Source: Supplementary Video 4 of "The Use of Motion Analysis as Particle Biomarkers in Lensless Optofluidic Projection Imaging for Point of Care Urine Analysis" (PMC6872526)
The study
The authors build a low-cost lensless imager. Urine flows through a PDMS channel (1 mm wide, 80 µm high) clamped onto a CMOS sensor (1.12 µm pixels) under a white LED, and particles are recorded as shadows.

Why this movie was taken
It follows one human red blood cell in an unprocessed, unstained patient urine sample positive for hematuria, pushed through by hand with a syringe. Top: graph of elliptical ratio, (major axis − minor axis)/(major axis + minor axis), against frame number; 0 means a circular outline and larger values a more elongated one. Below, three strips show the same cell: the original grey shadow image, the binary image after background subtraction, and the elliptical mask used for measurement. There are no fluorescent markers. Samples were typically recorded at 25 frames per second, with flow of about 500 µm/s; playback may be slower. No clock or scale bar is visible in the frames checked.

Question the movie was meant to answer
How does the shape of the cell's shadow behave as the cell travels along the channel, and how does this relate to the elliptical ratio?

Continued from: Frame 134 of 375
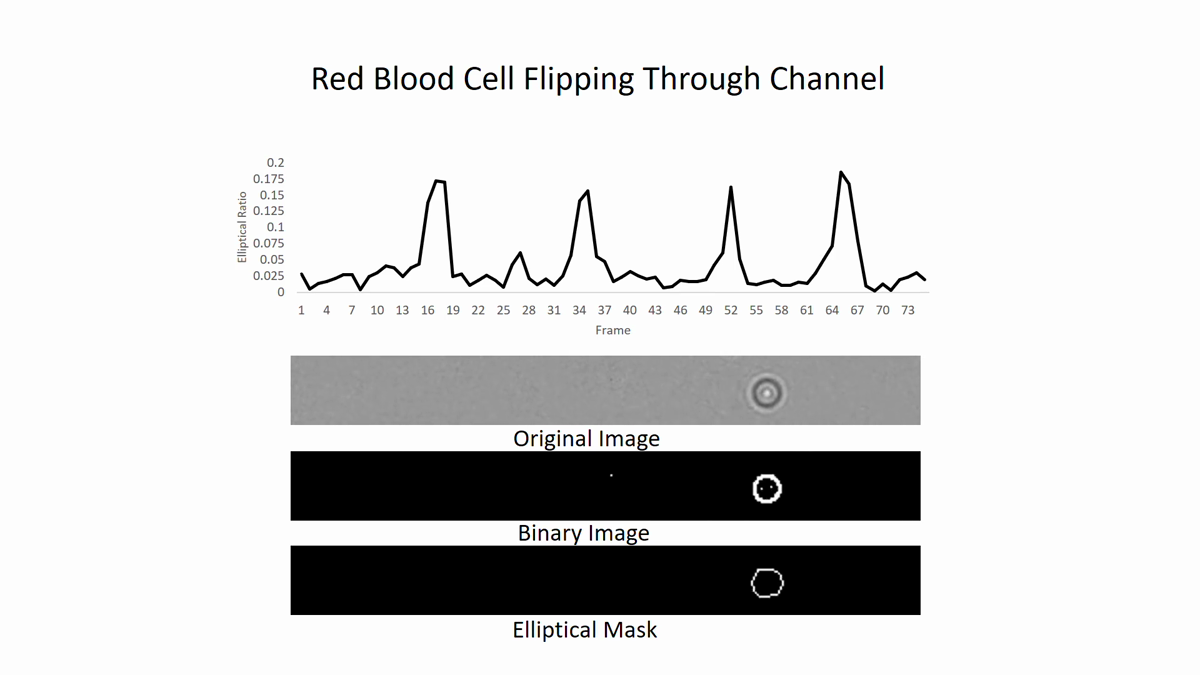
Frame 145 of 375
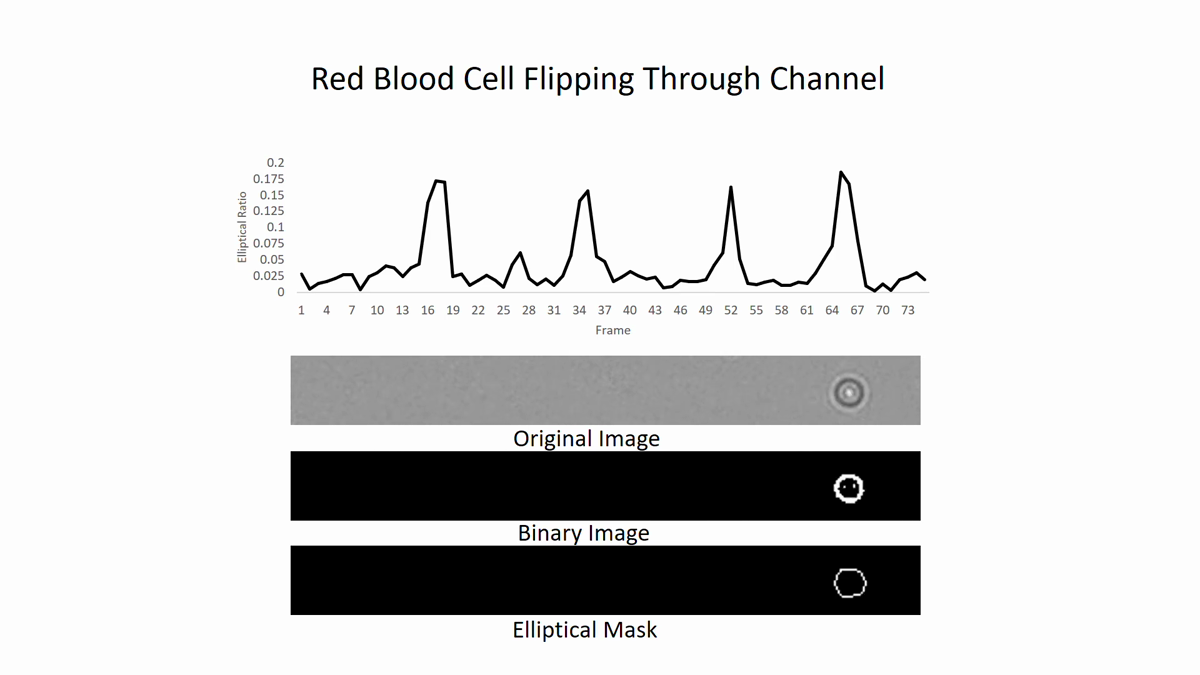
This is the replayed fourth flip, so it adds no new event, but the red cell's interior suggests that it tips and rights itself more evenly than the graph implies. Uneven inner arcs appear at recorded frame 61 while the ratio is still near 0.015. They strengthen through 63 and 64, the cell is a dark oblique oval at 66, arcs remain at 68, and it is concentric by 70.

If edge-on falls near 65.5, frames 63 and 68 are equally far from it: about 27° of tilt for an ideal 4:1 disc flipping every 17 frames. Both show similar arcs, yet the ratio is about 0.05 before and 0.01 after. The graph is nearly even closer to the peak, so my earlier contrast between slow climb and steep fall was overstated and needs no change in turning.

Two signs of turning disagree. The oval leans opposite to the third flip's, as successive half-turns about a tilted axis would give. Yet just before this flip the lower, downstream side thickens, whereas the upstream side did before the first and third, which simple continuous tumbling would not predict. Diffraction makes the interior the weaker guide, so half-turns remain more likely than rocking, without being proved.

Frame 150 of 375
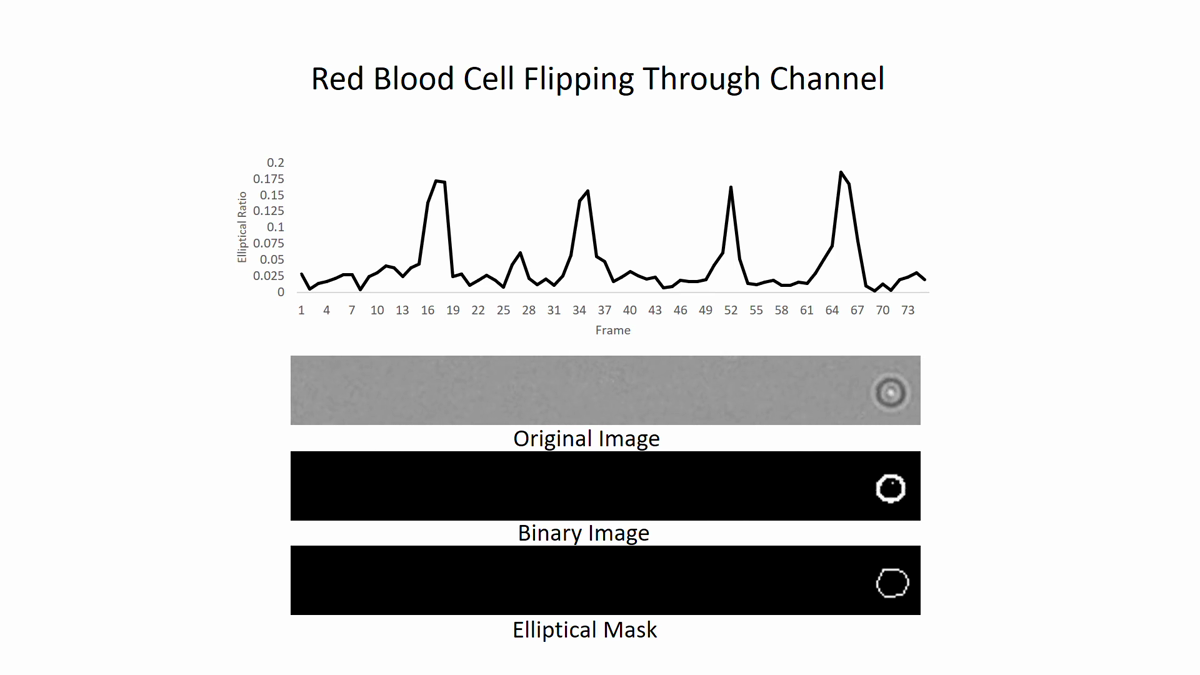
This is the replayed end of the recorded passage, so it adds no new event. The red cell stays in its slow, face-on phase as it is carried a little over one shadow width downstream at a fairly even pace. Its grey rings remain concentric and its mask nearly round, while the graph only drifts between near zero and 0.03, within its usual flicker.

The binary interior is less steady: small marks around the centre grow into short, uneven arcs near recorded frames 72–73 and then almost vanish. A rigid disc edge-on near 65.5 should lie flattest at about 72–74, depending on whether the next half-turn takes 13 or 17 frames. Faint arcs therefore probably reflect the inner diffraction ring hovering near the detection threshold, not tilt. This weakens my earlier reading of growing paired marks as a first sign of tipping; thicker arcs still count when the grey centre is also lopsided.

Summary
Urine carries a red blood cell passively along the channel, and the speed gradient across the flow probably turns it like a nearly rigid disc. Lying face-on to the sensor, along the flow layers, the disc feels little torque and lingers. Once tipped, it spans faster and slower layers and turns quickly.

The cell begins round and ringed, then narrows to a small, dark oval four times, near recorded frames 17–18, 34–35, 52 and 65–66 (about 0.7, 1.4, 2.1 and 2.6 s if recorded at 25 frames per second). Each time its ringed outline returns within a few frames. The ovals lean to alternate sides of the flow, about 36°, 45°, 70° and 48° from it. The cell moves about 8% slower around its flips than between them, and leaves the strip face-on near frame 75. This repeated recovery favours turning over lasting deformation, and a sphere is unlikely.

Frame 76 restarts the same passage. The 375 frames hold five replays of one 75-frame passage, so the evidence is one cell and four flips.

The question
The cell's shadow alternates between long round phases, with a ratio mostly below about 0.05, and brief oval phases peaking at about 0.16–0.18. Peaks come roughly 17, 17 and 13 recorded frames apart. Frames 1, 40 and 150 show the round state; frames 17–18, 35, 52 and 65–66 show the ovals, and their replays near 93, 110, 127 and 141 match.

The movie clearly answers how the shadow and ratio change together, but only partly shows how the cell moves. The alternating lean favours half-turns about a tilted, wobbling axis, like the flip-flopping of red cells in weakly sheared, thicker fluid [PMC8767062]. It is not proof, because the shadow's interior does not clearly reverse after each flip. The ratio also misses moderate tilt: at frame 111 the interior is lopsided while the mask is nearly round. The bump near frame 27 is probably a measurement artefact.

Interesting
1. The last interval shortens to about 13 frames although the cell's speed, averaged over the cycle, is unchanged. Slight asymmetry, brief bending or a small change in local shear could cause this. The shortening is fairly certain, its cause is not. Tracking many cells at a higher frame rate under pump-driven flow, with fixed cells as rigid controls, would test it.

2. The cell advances only about 60–80 µm per flip if each image pixel covers 1.12 µm, suggesting that it turns about 5–6 µm from the floor or roof. Its slowing around each flip would fit a rim swinging toward a nearby wall. Confidence is low to moderate, because the image scale and the cell's thickness are assumed. Holographic height tracking beside calibration beads would test it.

3. Peak ratios stay far below the 0.6 expected of an 8 × 2 µm disc edge-on. Urine may have swollen the cell, but blur, coarse sampling, the fitted mask or incomplete tilt could each explain it. Swelling is a guess. Measuring urine osmolality and comparing cells in isotonic and hypotonic media, with side-view microscopy, would separate these.

